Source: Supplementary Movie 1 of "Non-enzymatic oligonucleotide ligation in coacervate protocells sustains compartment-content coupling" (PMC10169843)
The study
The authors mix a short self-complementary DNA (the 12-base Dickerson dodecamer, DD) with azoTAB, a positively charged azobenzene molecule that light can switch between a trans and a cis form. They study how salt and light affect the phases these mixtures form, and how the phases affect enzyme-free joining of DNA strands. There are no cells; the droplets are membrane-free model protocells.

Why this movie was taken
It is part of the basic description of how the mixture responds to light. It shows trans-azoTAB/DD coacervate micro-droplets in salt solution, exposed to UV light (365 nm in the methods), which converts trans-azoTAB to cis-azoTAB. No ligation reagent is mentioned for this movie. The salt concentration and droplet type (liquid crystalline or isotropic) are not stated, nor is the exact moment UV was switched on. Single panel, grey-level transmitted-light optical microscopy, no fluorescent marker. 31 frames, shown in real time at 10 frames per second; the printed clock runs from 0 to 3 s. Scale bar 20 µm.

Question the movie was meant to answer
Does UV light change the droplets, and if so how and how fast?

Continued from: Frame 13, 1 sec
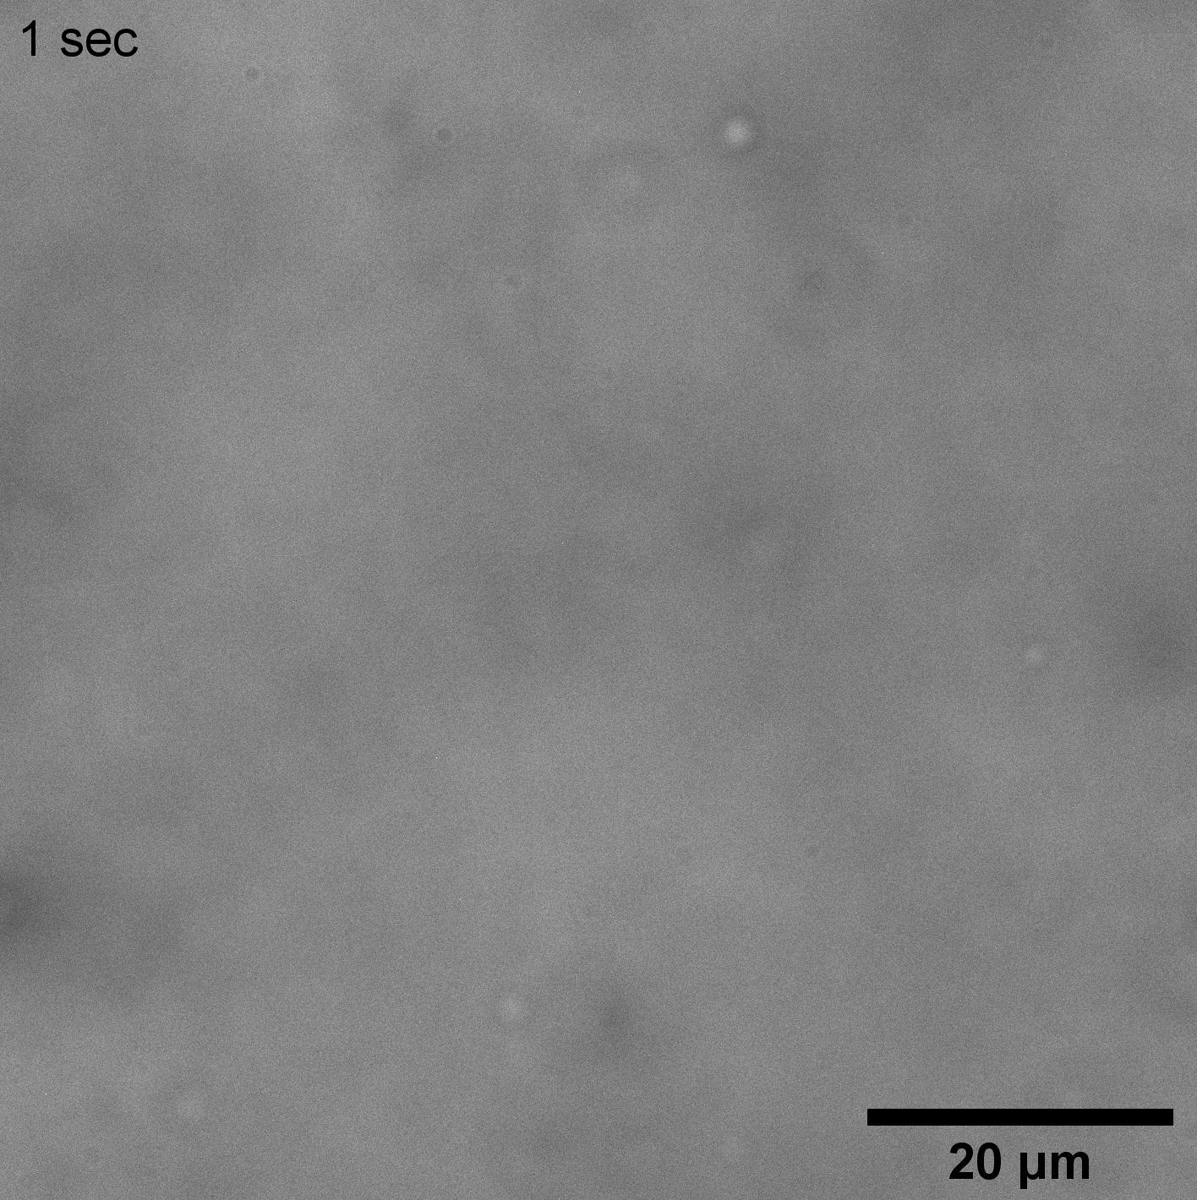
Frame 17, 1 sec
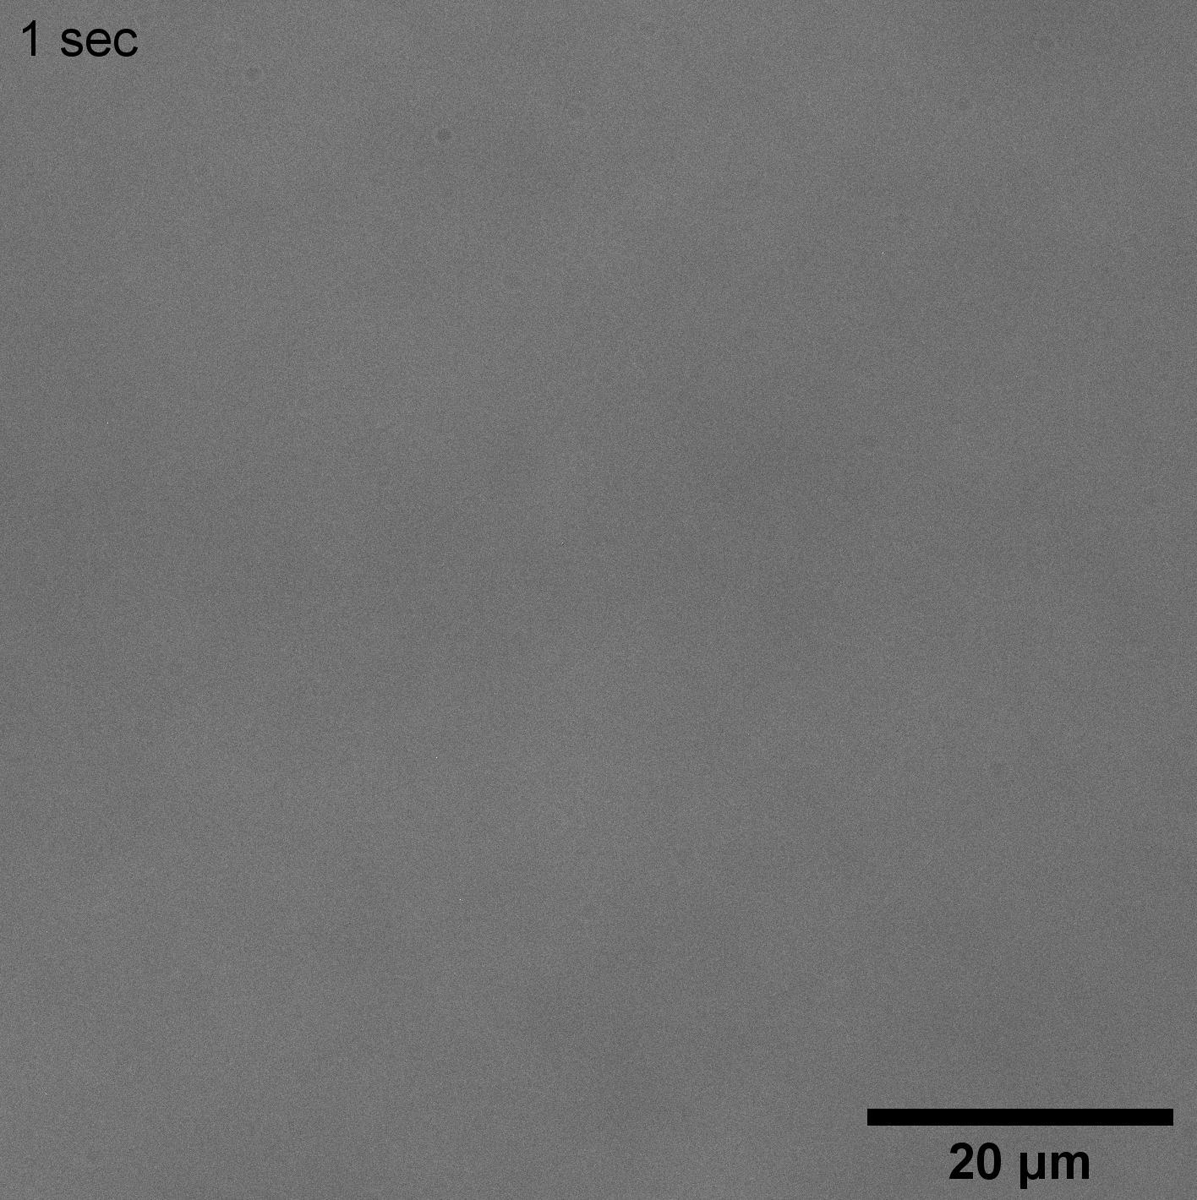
The droplets have now dissolved completely as far as transmitted light can show, and their contents are still mixing into the surrounding solution. The last bright-centred droplets disappear within about 0.1 s, including the brightest one near the top. The shadows left by the two large droplets at the left and right edges spread and mostly fade within 0.1–0.2 s. Broader, fainter patches higher on the left and near the centre fade more slowly, and a trace of them remains at the end of this interval, so the solution is not yet quite even.

That timing supports the earlier guess that the shadows were released DNA and azoTAB. A free 12-mer duplex in water typically diffuses around 10 µm in 0.3 s, enough to erase a droplet-sized patch, whereas an intact micrometre-sized droplet would move less than 1 µm. Wider patches, made by many droplets at several depths, should take longer. Out-of-focus remnants that dissolved in the same interval remain possible.

The few tiny dark specks that stay put are probably dirt on the glass or optics, not surviving droplets. Clusters of DNA and azoTAB too small to resolve could still exist.

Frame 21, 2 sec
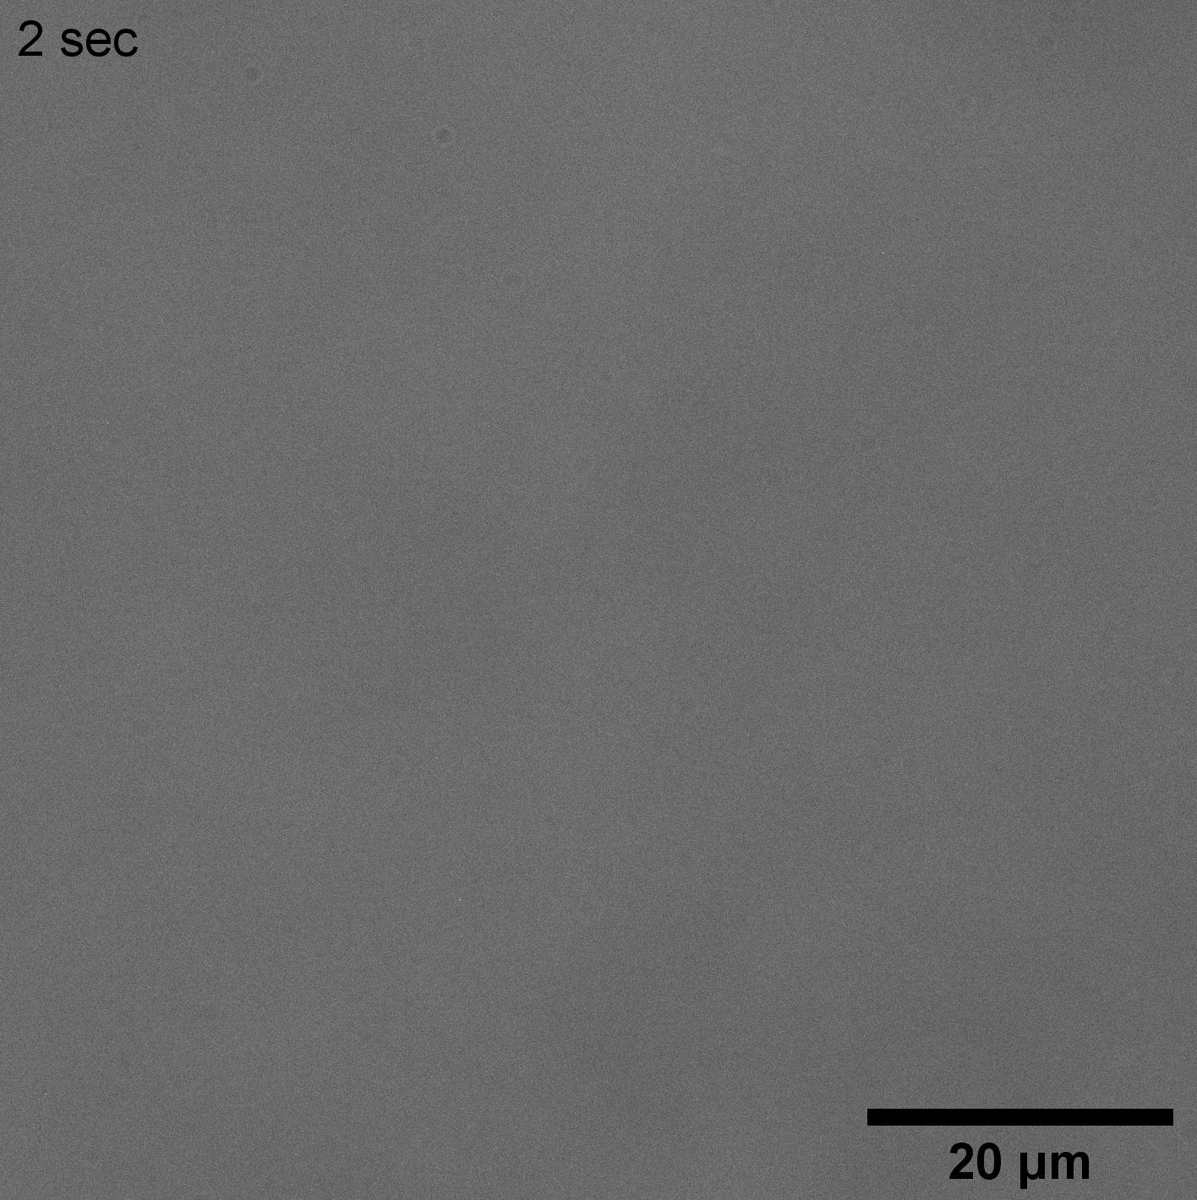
The released DNA and azoTAB finish spreading over these 0.4 s: the last faint, broad patches on the left and near the centre fade, leaving one even solution. No droplets reappear and no smaller ones drift into focus. The dissolved state is therefore holding, rather than being a brief gap before the components condense again. That fits azoTAB being kept mostly cis, by continued UV or simply because relaxation to trans in the dark is slow; a related azobenzene surfactant keeps its cis form for about 40 h at 20 °C (PMC7793112). The movie does not show whether the lamp is still on, so it cannot separate the two.

The field also dims evenly by about 6%, continuing after the droplets have gone, so loss of the droplets alone does not explain it. The cis form of that related surfactant has an absorption band near 437 nm (PMC7793112), so continuing conversion could contribute, but a change in illumination would look the same. The remaining specks keep their positions, while free micrometre-sized droplets would have wandered as they did earlier, which strengthens the case that they are dirt.

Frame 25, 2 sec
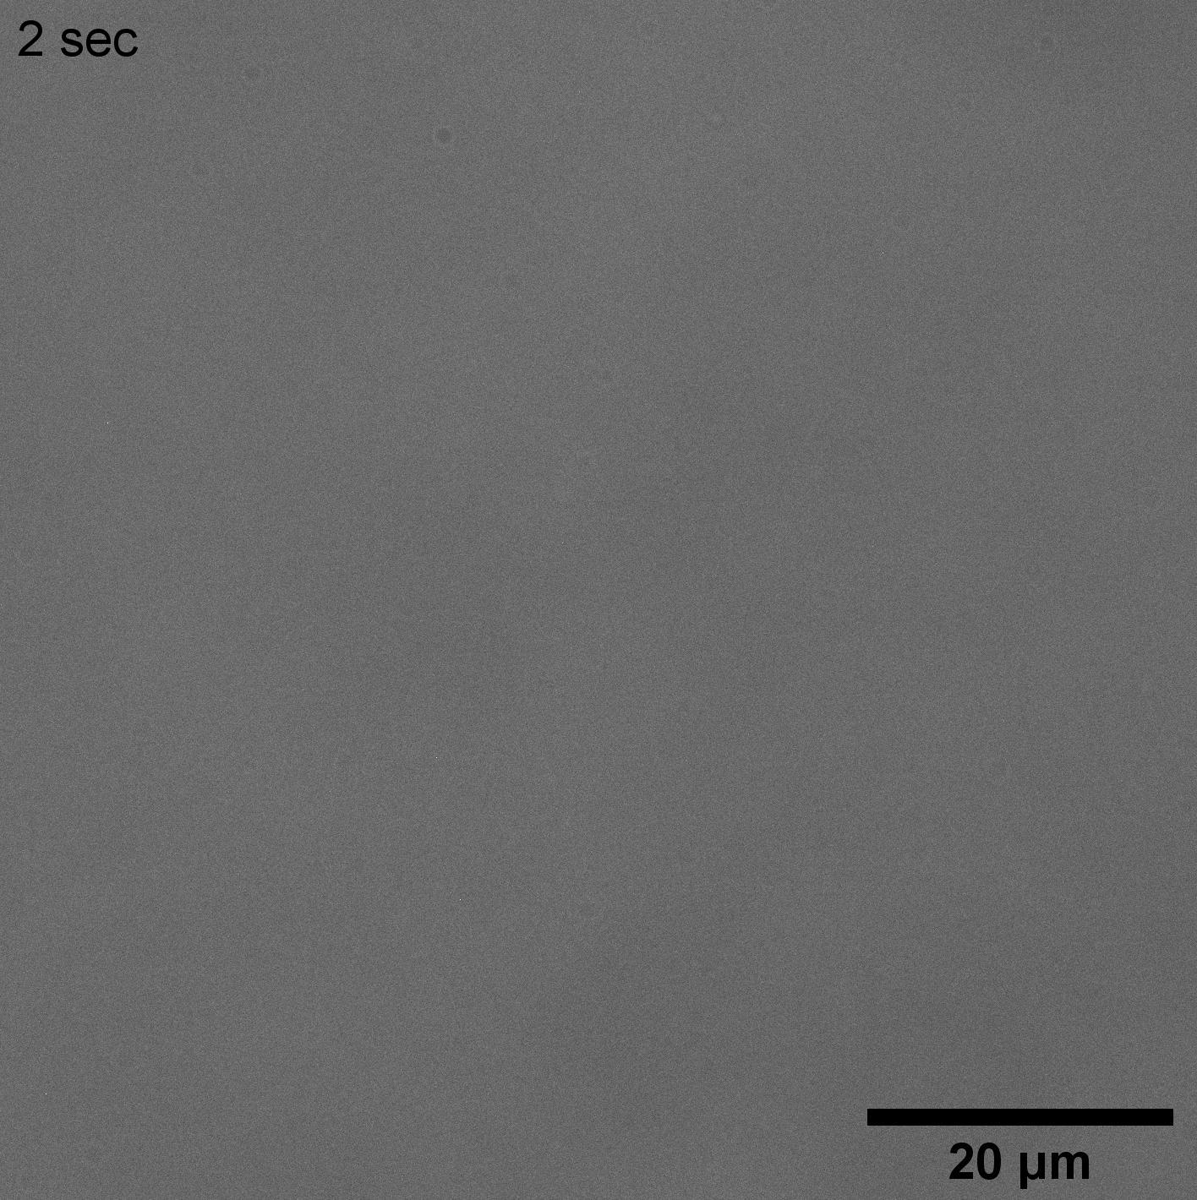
The DNA–azoTAB mixture did not visibly change over these 0.4 s: it stays one even solution, with no droplets nucleating and no new patches of contrast, and the few specks hold their places. The dissolved state has therefore lasted through the interval, although too briefly to say whether it is permanent.

What probably continues unseen is mixing between former protocells. With the typical diffusion rate of a free 12-mer duplex, DNA would spread roughly 20 µm in a second, further than the gaps between many of the original droplets. Material from neighbouring compartments has therefore probably intermingled, and any droplets formed later by switching azoTAB back to trans would contain a shared pool rather than their earlier contents. Unlabelled transmitted light cannot follow individual molecules, so this rests on expected diffusion.

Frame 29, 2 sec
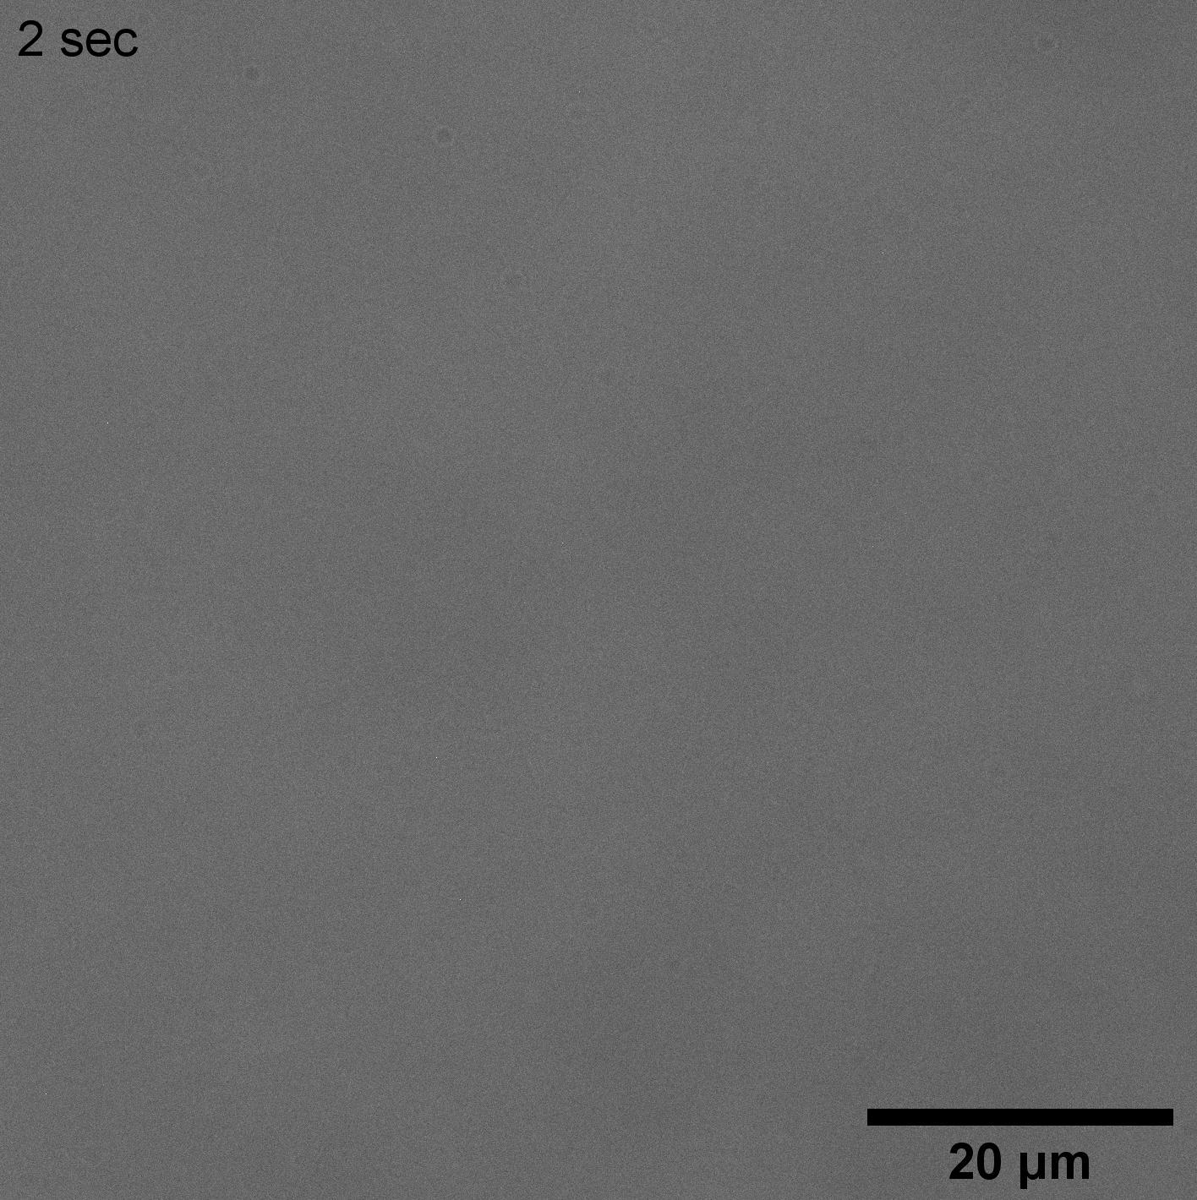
The DNA–azoTAB mixture did not visibly change: it remains one dissolved phase, with no droplets condensing anywhere in view. The specks seen here also keep their places, and the faint differences between moments are no larger than flicker. The light level is steady too, having stopped falling, as would be expected if the trans/cis balance has settled, though steady illumination alone would look the same.

The dissolved state has now lasted more than a second, longer than the visible break-up took. In another movie from this study, a clear cis-azoTAB/DD solution clouds with tiny droplets within about half a second once blue light takes effect, so these components can condense that fast when trans-azoTAB returns. A mixture still well inside its two-phase region would probably have begun to cloud again here. The continuing clarity therefore supports the idea that cis-azoTAB moved the whole mixture out of that region, rather than merely breaking droplets into pieces that could soon regrow. Slow condensation or clusters too small to resolve remain possible, and this movie does not itself test reversal because nothing here shows azoTAB being switched back to trans.

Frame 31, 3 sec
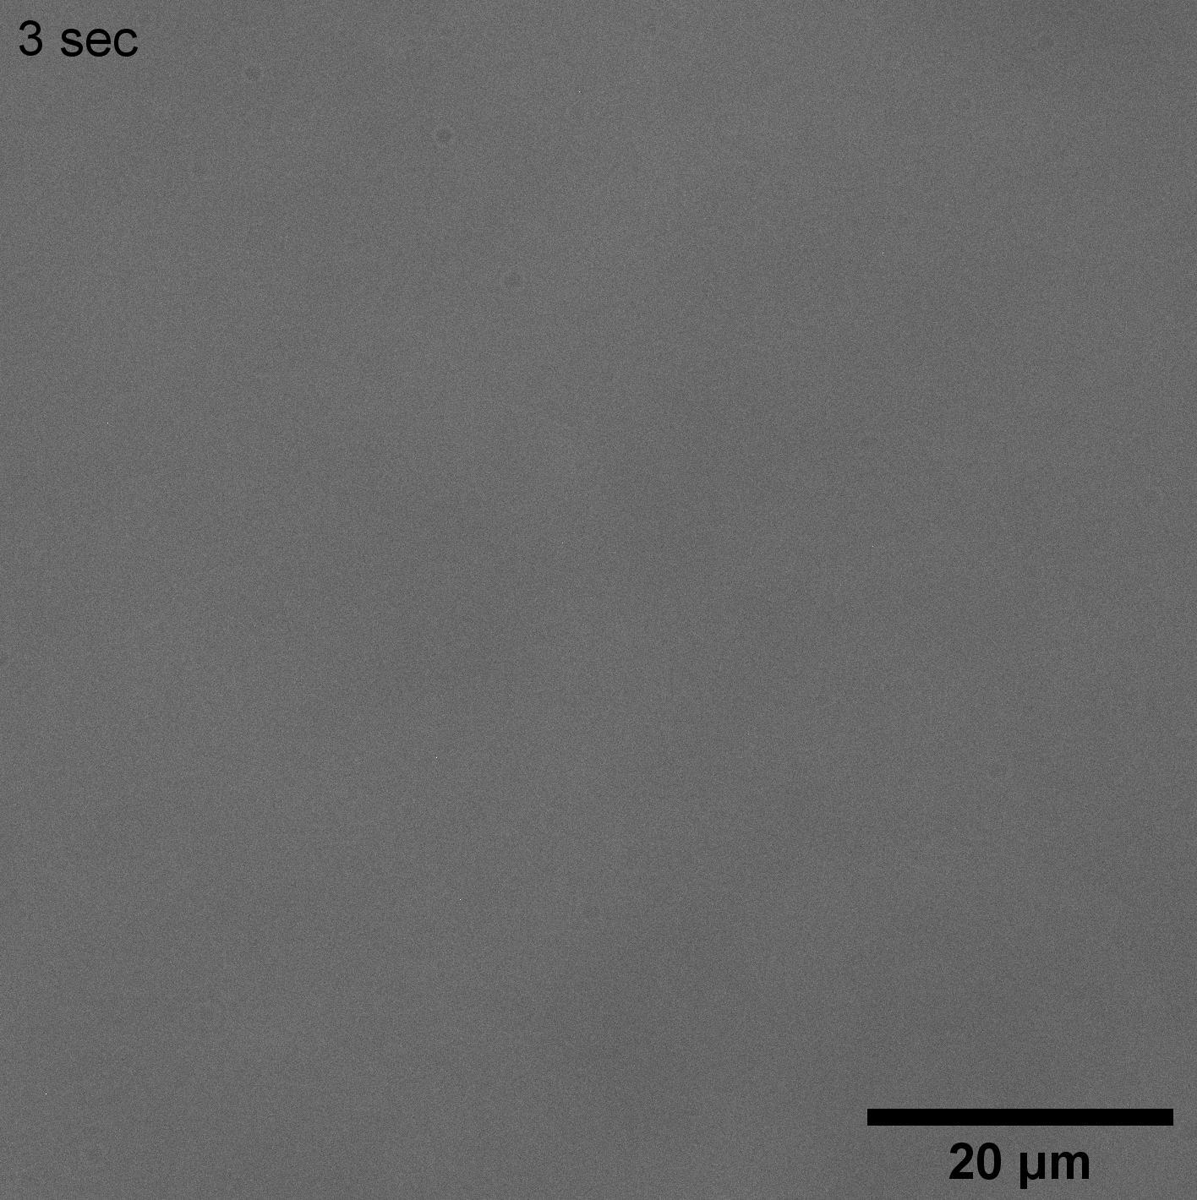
The DNA–azoTAB mixture did not visibly change over these last 0.2 s: it ends the movie as one dissolved phase, with no droplets re-forming and the fixed specks still in place.

Taken together, the movie shows intact droplets for roughly the first second, then fusion and complete visible dissolution within about 0.3 s, and mixing to an even solution over roughly another 0.7 s. The delay before UV acts cannot be measured because its onset is unstated; if the slight dimming just before the first mergers marks it, the droplets respond within 0.1–0.2 s.

The simplest explanation is still that converting trans-azoTAB to cis weakens tail packing and DNA binding enough to abolish phase separation. Local heating by absorbed light could also loosen the droplets, and this movie has no non-switching control. However, warmth would be lost within moments of the lamp going off, and in another movie of this study blue light, which also deposits heat, makes cis-azoTAB/DD condense instead, which favours the switch.

For a protocell, this means losing the compartment that crowds DNA strands together. Dispersal would probably slow end-to-end joining, though nothing here tests ligation.

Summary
These membrane-free protocells are held together by attraction between DNA phosphates and azoTAB's cationic heads, with packing of the flat trans tails probably adding cohesion. While the clock reads 0 s, droplets about 1–6 µm across keep their sizes, sharp edges and smooth interiors. Suspended ones diffuse, and touching pairs stay separate behind persistent contact lines. Only a slight, even dimming just before 1 s hints that something has changed.

As the clock reaches 1 s, touching pairs fuse while small droplets already shrink; 0.1 s later most small ones are gone and larger survivors are smaller, mostly with softened edges. Within about 0.3 s even the large droplets have dissolved. Their own shadows mostly fade in 0.1–0.2 s and wider, fainter patches by about 2 s, probably as released DNA and azoTAB diffuse away. From then through 3 s the mixture stays one even solution with no droplets re-forming.

The likely cause is conversion to bent, more polar cis-azoTAB, which in related systems packs and binds DNA less well, so the mixture leaves its two-phase region. The molecular steps are inferred, as is mixing between former compartments.

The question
The movie answers this partly. It clearly shows how the droplets change: the clock 0 s frames show a stable condensed phase, the clock 1 s frames show fusion and shrinkage together, then dissolution within about 0.3 s, and the 2 and 3 s frames show that no droplets return. Loss at several depths rules out simple defocus.

Given the stated exposure, UV is the likely trigger, but its onset is unmarked, so the delay from light to response cannot be measured; if the first dimming marks it, the delay is 0.1–0.2 s. The field goes on darkening until soon after 2 s and then levels off, which could track cis-azoTAB forming, though altered illumination is not excluded. Without a non-switching control, this movie alone cannot separate photoisomerization from heating. Another movie of the study shows blue light making droplets form from cis-azoTAB/DD, which favours the switch. This movie does not itself test reversibility, effects of salt or droplet type, or whether the DNA stays paired. In a further movie, of a related sample with ligated DNA, UV removes the isotropic outer phase while liquid-crystalline cores remain, so droplet type and DNA length may matter.

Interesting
First, touching pairs that were stable for a second fuse just as dissolution begins. Merged droplets hold about 85% of their partners' combined volume, so material is already leaving. Cis-azoTAB may lower the barrier at the contact, through altered surface charge, tension or viscosity. Swelling that pushes neighbours together is less likely, since most isolated droplets are shrinking. The mergers are clear, the cause is not. Low-dose UV with high-speed imaging and zeta-potential measurements could separate these.

Second, small droplets shrink first and vanish before large ones. In the first 0.1 s, droplets near 2 µm typically lose 0.6–0.9 µm of diameter while those near 4 µm lose only about 0.1–0.3 µm. This suggests loss through the surface by diffusion, which is faster from small spheres, although UV absorption could also delay switching inside large droplets. I am moderately confident. Tracking radius against time at several UV intensities would help: loss rates that stop rising with intensity would point to transport limits.

Third, the shadows left by the largest droplets fade in 0.1–0.2 s while wider patches take up to about 0.8 s, which fits release as small, fast-diffusing species rather than lasting fragments. I am moderately confident, since out-of-focus remnants could look similar. Fluorescently labelled DNA with FRET-paired strands could follow both spreading and duplex integrity, with light scattering to detect leftover clusters.

